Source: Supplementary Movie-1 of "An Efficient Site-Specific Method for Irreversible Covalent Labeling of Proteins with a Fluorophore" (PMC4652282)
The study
The authors attach small fluorescent dyes to purified E. coli DNA mismatch repair proteins through a six-amino-acid tag (ald6), whose cysteine is enzymatically converted to a reactive aldehyde and then linked to a HIPS-modified dye. They then test how the labelled proteins behave in bulk and single-molecule assays.

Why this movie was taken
It belongs to the single-molecule test of labelled EcMutS, the protein that recognises mismatched nucleotides. There are no cells: purified protein is imaged by prism-based TIRF microscopy on a 17 kb lambda DNA with a single mismatch 6 kb from one end. Red is the dye on MutS. It is probably Alexa Fluor 647 on EcMutS-his6/ald6; the companion movie would then show Alexa Fluor 555 on the D835R,R840E mutant, but the text does not make this assignment certain. The DNA is not visible in the frames shown. Single panel, strongly enlarged, so individual camera pixels are visible. Frame interval, scale and DNA orientation are not given.

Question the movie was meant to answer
How does a single labelled MutS behave on mismatched DNA over time, in position and in signal?

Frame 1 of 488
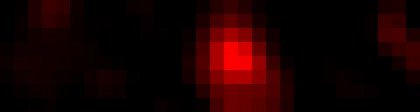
A single labelled MutS appears to be held near the surface at the start, probably on the mismatched lambda DNA, though with the DNA unseen this frame cannot exclude MutS stuck to the glass. MutS works as a dimer that closes around the duplex and searches for mispaired bases. Other work shows that it scans briefly in its ADP-bound or nucleotide-free form, pauses at a mismatch and then, on binding ATP, becomes a long-lived sliding clamp that diffuses along the DNA and can recruit MutL. The movie tests whether MutS carrying a dye on its ald6 tag still does this: a pause should hold its position, sliding should make it wander along one axis, and release or bleaching should end its signal.

Here the dye is concentrated in one compact spot a few pixels wide, as expected of one emitter blurred by diffraction, so MutS stayed fairly localised during this exposure. Freely diffusing protein would smear into background. A weaker extension on one side could come from movement or a second, dimmer molecule. The faint patches farther away may be background or other MutS. Brightness alone does not say whether one or both subunits carry dye, and one frame cannot separate mismatch binding from a snapshot of sliding.

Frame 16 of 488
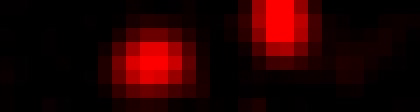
MutS now behaves like a protein sliding on DNA. It barely moves at first, then shifts by about two camera pixels, stays near its new position, and by this frame has moved about three more in the same direction. Nearly all of this travel lies along one axis, as expected if the tethered duplex guides it, which weakens the stuck-to-glass reading. A sliding clamp is probable, but MutS scanning before mismatch recognition would also move in one dimension. Two same-direction shifts are too few to show directed motion, since thermal diffusion can produce them by chance, and the brief stays need not mark the mismatch.

The weak extension noted earlier was more likely a separate, dimmer emitter: a faint signal stays roughly where it was as MutS moves away, which also argues against stage drift. A second bright molecule appears abruptly off this axis, probably another labelled MutS reaching the surface or a neighbouring DNA.

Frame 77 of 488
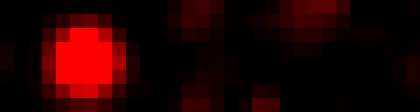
MutS slides back and forth along one axis, as expected of thermally driven one-dimensional diffusion on DNA. It drifts about two and a half camera pixels back the way it came, reverses and travels about seven outward, returns by about four within a few frames, then moves out again by more than four. Sideways scatter stays near one pixel. These reversals argue against directed motion. A faint emitter near the edge of the view keeps roughly its place, so stage drift does not explain the travel.

At its outermost point MutS then stays within about half a pixel for the last six frames. This could be a pause at the mismatch, but MutS is also brightest here and jitters least sideways, as it would near a tethered end, where the duplex is held close to the surface in the evanescent field. In similar assays the DNA is anchored at both ends (PMC9530208). A clamp that meets such a barrier would turn back or linger by chance. The persistent, wandering signal makes an ATP-bound sliding clamp more likely than mismatch-bound MutS, although the nucleotide state is unseen. The bright off-axis molecule vanishes at once, and two other bright molecules flash close to the path for a single frame each, probably brief encounters with the surface or the DNA.

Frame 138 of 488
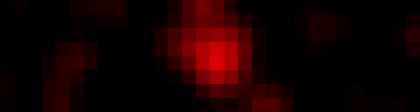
MutS first stays at its outermost point for a few more frames, then leaves and diffuses again before a large excursion. While it stays its position varies no more than that of a stuck molecule, then it moves back by more than four camera pixels. For most of the interval it wanders over a stretch of about three and a half pixels with several reversals, and finally it moves about six to seven further along the same axis within about eight frames. Sideways scatter remains near one pixel, so the DNA probably still guides it. The early stay could be mismatch capture, but a clamp turned back at a tethered DNA end would also linger there. The wandering stretch is ordinary diffusion rather than a pause.

The signal dims, brightens and dims again, which makes lasting recruitment of a second labelled MutS a less likely cause of the earlier brightening. It probably reflects changing height in the evanescent field, or dye fluctuation. The final spot is dimmer and elongated, perhaps because MutS moved during the exposure. It has not been lost. Another bright off-axis molecule appears, stays fixed for 14 frames and vanishes, probably stuck to the surface until it left or bleached. MutS covers more than three pixels in that time, so the view itself did not drift. A second visitor lasts only two frames.

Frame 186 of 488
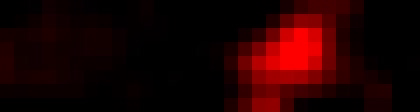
MutS goes on diffusing along the DNA without settling at one site. Around its position at the last note it steps back and forth by roughly two to four camera pixels with several reversals, then moves about six pixels or more onward along the same axis by this frame. Sideways scatter stays near one pixel. No stop is repeated, so nothing here can be called mismatch recognition. The persistent, mobile signal remains most consistent with a sliding clamp, probably ATP-bound.

A faint emitter beside the path keeps roughly its place. It separates clearly when MutS slides away and trails behind once MutS has passed, so overlap explains much of the elongation in this interval. MutS itself dims and recovers, as expected if its height in the evanescent field or its dye fluctuates.

Two other bright molecules appear briefly, on opposite sides of MutS and about one pixel off its line. One is smeared and lasts a single frame, so it probably moved during the exposure. The other lasts two frames and lies well beyond the outermost point where MutS turned back. If a DNA end caused that turn, this second visitor was probably on the surface; the first could be a short-lived contact with the DNA or with the glass.

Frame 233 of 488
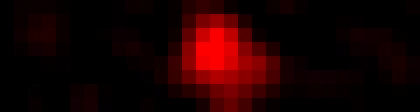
MutS continues its random walk along the DNA and has not let go. It moves about one camera pixel further out, turns back by nearly four, goes out again by about four to slightly beyond its earlier limit in this interval, and then travels back almost seven by this frame, with only brief interruptions. Its net return is nearly six pixels, while sideways scatter stays near one pixel, so the duplex probably still guides it. For the first eighteen frames or so it remains within two and a half pixels, but it keeps stepping and this is no longer than chance lingering would give, so a fixed stop at the mismatch is unlikely.

The faint emitter stays near its old place while MutS moves from one side of it to the other, and partial overlap probably explains some of the stretched shapes. A clamp encircling DNA should not easily pass a protein bound to the same duplex, so this emitter, which lies slightly off the path, probably sits on the nearby surface. MutS remains bright without sustained loss, supporting a long-lived clamp, but nucleotide state and dye number remain unresolved.

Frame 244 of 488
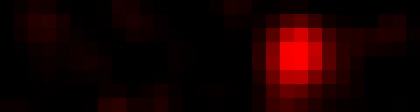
MutS makes a mostly one-way excursion along the DNA, undoing most of the net return in the last note. It moves out by nearly two camera pixels, slips back by about one, then covers about five more with almost no reversal. Sideways scatter stays within about a pixel, so the duplex probably still guides it. A short run like this is expected now and then in a thermal random walk, and given the earlier reversals it need not mean flow or directed travel. In other work, the ATP-bound clamp diffuses without hydrolysing ATP for each step. The back-step shows no capture at the mismatch.

The brightest part of the signal is saturated, which would hide small changes, but MutS shows no sign of bleaching or release. The faint emitter beside the path still forms a shoulder on MutS at the start, and by the time MutS has moved on its place is dark. It has probably bleached or left within this interval. MutS slid past that place and kept its own signal, which fits a neighbour on the glass rather than a second protein on the same duplex.

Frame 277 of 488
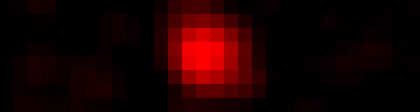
MutS makes its longest uninterrupted run so far and shows no sign of stopping at a preferred site. It first barely moves, dips back by about two camera pixels, slides out by more than five to its farthest point on this side, then reverses and covers about ten. After one small counter-step, its last twelve frame-to-frame shifts all go the same way. Sideways scatter stays near one pixel, so the duplex probably still guides it. A run of that length arises by chance in roughly a quarter of random walks as long as this record, and the outward trip just before it argues against steady flow.

Such wide travel further favours a sliding clamp over mismatch-bound MutS. In other work, the ATP-bound clamp contacts DNA loosely and diffuses faster than scanning MutS, carrying the mismatch signal to MutL. Speed could separate these states, but time and length scales are missing here.

A dim shoulder appears on different sides of MutS, which fits motion during exposure better than one fixed neighbour. The signal persists, so neither release nor complete bleaching has occurred.

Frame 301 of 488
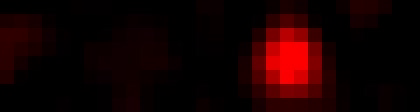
MutS reverses twice more and stays on its one-dimensional path, so thermal diffusion along the duplex remains the best reading. It drifts about two and a half camera pixels one way, turns and covers nearly six the other way, slips back by just under one, then moves over three more to its present place. Sideways scatter is about one pixel. The stretch it has left goes dark, so the complex moved as a unit and left no bright labelled partner behind.

Just before the final step, MutS holds within about a pixel and looks narrow along the path but longer across it. It probably moved little along the DNA during those exposures, while sideways motion of the tethered duplex could have blurred it. This is too short to call mismatch recognition. MutS dims slightly midway and recovers, so release and bleaching have still not occurred. A sliding clamp remains probable; its nucleotide state is unseen.

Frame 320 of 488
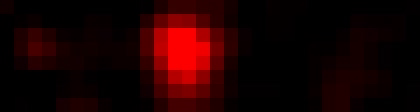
MutS makes a long, nearly unbroken excursion along the DNA, passing through this stretch without a visible hold at any site. Five successive displacements go the same way, by about one, one, two, two and a half, and one camera pixel, before MutS turns back by about one. Five matching steps are uncommon in any single stretch of a random walk, but expected occasionally in a record this long. The earlier reversals still favour thermal diffusion over flow or a motor-like process. Sideways scatter stays near one pixel, so the duplex probably still guides the protein.

MutS dims early, recovers, dims again midway through the run and ends bright. This recovery rules out permanent loss of the whole signal and is probably due to changing height in the evanescent field, motion blur or dye fluctuation. During the faster part a faint tail lies on the trailing side, as movement within the exposure would produce. A long-lived sliding clamp remains probable, though its nucleotide state is unseen.

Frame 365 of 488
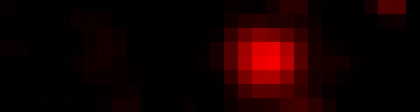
MutS keeps diffusing back and forth along the DNA, still without evidence of capture at the mismatch. It moves just over three camera pixels one way, returns by about four, wavers there within about a pixel and a half for several frames, and goes on by a further four to five. It then backs up by about four and a half before moving about five forward. Its sideways position varies by only about one pixel, so the duplex probably still guides it. The wavering stretch is short and still contains steps, so chance lingering explains it.

The signal falls by nearly a third from one frame to the next while MutS barely moves, stays mostly low through the rest of the interval and largely recovers by the end. The sudden start without travel argues against motion blur and favours a dye switching state or the duplex lifting in the evanescent field. The recovery argues against bleaching of one dye on a doubly labelled dimer. MutS has therefore not been released, which still suits a long-lived sliding clamp, probably ATP-bound.

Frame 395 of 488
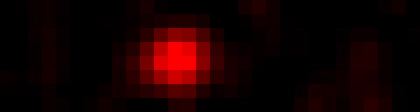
MutS keeps diffusing along the DNA and makes a net excursion of just over six camera pixels. It first jitters over about two pixels in both directions, then travels about five one way, reverses by two and a half within two frames, and resumes the original direction for about five more. The reversal midway shows that MutS does not stall there. A run broken by a back-step suits thermal diffusion. Sideways scatter is mostly near one pixel, so the duplex probably still guides it.

MutS looks stretched across the path during the jitter and again, more broadly and brightly, near the reversal, then becomes compact. Sideways motion of the tethered DNA could cause the stretching, and a height or dye fluctuation the brightening. A brief second labelled MutS is possible, but nothing lasting joins it. A bright off-axis molecule stays at the edge of the view for the first frames and vanishes, probably bleaching or leaving the surface. The bound MutS persists, as a long-lived sliding clamp should.

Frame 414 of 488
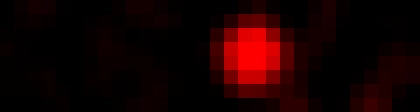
MutS keeps sliding back and forth along the DNA, with only one very brief stay. It first drifts on by about one camera pixel and turns, then travels nearly six the other way in seven frames. It reverses by almost four, keeps within about half a pixel for five frames, and moves about four more in the outward direction. The stay is too short to call mismatch recognition, since chance lingering during thermal diffusion gives similar pauses. Sideways scatter stays near one pixel, so the duplex probably still guides it.

MutS dims once, just as it reverses, and recovers within a few frames. It stays compact while dim, so a height change or dye fluctuation explains this dip better than motion blur. Neither release nor permanent bleaching has occurred, so a long-lived sliding clamp remains probable, its nucleotide state unseen.

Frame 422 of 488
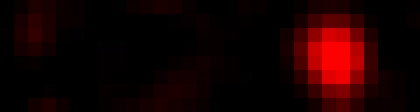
MutS makes another one-way excursion along the DNA, about six camera pixels, built from modest successive displacements. It first holds nearly still, then advances by about two pixels, a fraction of one, one, one again, and one and a half. No reversal is seen, but so short a run still fits a thermal random walk. The gradual advance suits a protein that stays on the duplex. It cannot distinguish continuous sliding from tiny hops, because one pixel probably spans hundreds of base pairs.

During the smallest advance, MutS shifts just over one pixel sideways and then partly back, probably because the tethered DNA flexes and carries it. MutS also dims sharply while still at its starting place, then recovers unevenly and ends bright, so little of that first dip can be motion blur; a height change or dye fluctuation is likelier. There is no release, bleaching or mismatch-like stop, so a long-lived sliding clamp remains probable.

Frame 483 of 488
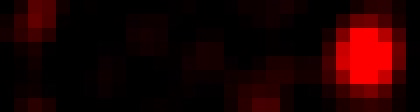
MutS shuttles back and forth along the DNA and with five frames left it is still bound. It goes out about two camera pixels, back three, out and back again, then out more than four, back more than five and out six, with smaller reversals between. It turns back four times near the same outer limit and spends its last thirty frames or so within about three pixels of it. Repeated reversals favour thermal diffusion over flow. The limit suggests a barrier, probably a tethered DNA end, although the duplex is unseen.

Two further signs fit this. Sideways jitter is only about a fifth of a pixel, roughly half its usual value, and the signal is bright and steady after one dip at the start. MutS behaved the same way at the opposite limit of its range, about 21 pixels away, whereas in between it is dimmer and jitters more. DNA held at both ends would do this, because its middle can swing and lift away from the surface. The linger here is therefore poor evidence for mismatch capture. A faint patch appears for one frame well behind MutS, probably a brief visitor. The persistence and mobility fit a long-lived sliding clamp and suggest that the dye-bearing protein can still move on DNA, although mismatch recognition itself and nucleotide state remain unshown.

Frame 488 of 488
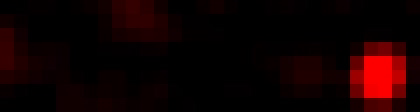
MutS stays on the DNA to the end, and over these last consecutive frames it moves little along the duplex. It steps back by about half a camera pixel, returns by about one, then jitters within about half a pixel. Such small frame-to-frame steps suggest that many of the longer shifts noted earlier built up over several frames, as thermal diffusion would produce. Five frames are too few to call this a stop at the mismatch or a barrier.

MutS instead shifts steadily sideways by about one and a half pixels in the last three frames. Ordinary flexing of the tethered DNA is a weak explanation, because MutS had jittered by only about a fifth of a pixel in this region. Stage movement, or a tether slipping, is possible, and without a fixed reference the cause stays open. MutS brightens, then ends smaller and dimmer, within its earlier reversible fluctuations. A faint off-axis visitor appears briefly.

The record ends before release or complete bleaching, so it gives only a lower limit on binding time. Long-lived, wandering MutS most resembles an ATP-bound sliding clamp, but no mismatch capture was demonstrated.

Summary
MutS is a dimer that closes around DNA and searches for mispaired bases. In other work, it pauses at a mismatch, binds ATP and becomes a sliding clamp that diffuses along the duplex and can recruit MutL; such long-lived MutS starts mostly at the mismatch and then wanders at random (PMC9530208). Here one labelled MutS is already present at frame 1 and is followed in every frame to 488. It moves along one axis with no net drift. Its mean squared displacement grows in proportion to the number of frames, by about one squared camera pixel per frame over the first 14 or so, as thermal diffusion on an unseen tethered DNA would produce. Long one-way runs (frames 265–277 and 305–316) are followed by reversals and are no longer than chance allows. MutS covers about 21 camera pixels in all, from an outermost stay at frames 72–81 to the opposite limit, where it lingers from about frame 458. Sideways scatter is under half a pixel on average, apart from an unexplained shift of about one and a half pixels in the last three frames. The signal dims and recovers several times, most clearly at frames 329–364, but never disappears. Real durations are unknown because no frame interval is given.

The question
The movie answers this partly. In position, labelled MutS wanders back and forth along one line between two limits, so it is mobile rather than fixed at the mismatch. In signal, it stays visible in all 488 frames with reversible fluctuations and no lasting loss, which gives only a lower limit on binding time. MutS is brightest and steadiest sideways at the two limits, and dimmer and more restless between them, as expected if the DNA is anchored at both ends and its middle moves away from the surface. This probably shows a long-lived sliding clamp travelling most of the tethered DNA. Loading, mismatch recognition, nucleotide state, release and dye number are not shown. Saturation, present in most frames, hides small brightness changes.

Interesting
1. MutS shows no preferred site in the interior of its path. If the two limits mark the ends of the 17 kb DNA, the mismatch lies about a third of the way in from one of them. MutS passes clear through both candidate places at least five times and never stays within a pixel of either for more than about ten frames, no longer than elsewhere. A loaded clamp may therefore slide past the mismatch without recognising it again. Confidence is moderate to low, because the DNA ends are inferred. Marking the mismatch and comparing tracks with matched DNA, in ADP and ATP, would test this.

2. MutS holds as still as a stuck molecule at frames 72–81, at one limit. Mismatch capture, brief sticking and chance lingering against a tethered end are all possible; the last is favoured by the strong signal and small sideways motion there. The labelled molecule in the companion movie also becomes brighter and steadier toward one limit. Staining the DNA after the record would show whether the hold lies at its end.

3. The long dimming from frame 329 begins in one frame without travel and later recovers, so position on the DNA cannot explain all brightness changes. A dye switching state or a lifted duplex could. Unsaturated imaging of immobilised MutS and a second dye would separate these.

4. Other bright molecules flash for one or two frames near the path (frames 23, 28, 142 and 146–147). They might be short MutS searches on the same DNA, but surface visits are as likely. Comparing visits on and off stained DNA would test this.

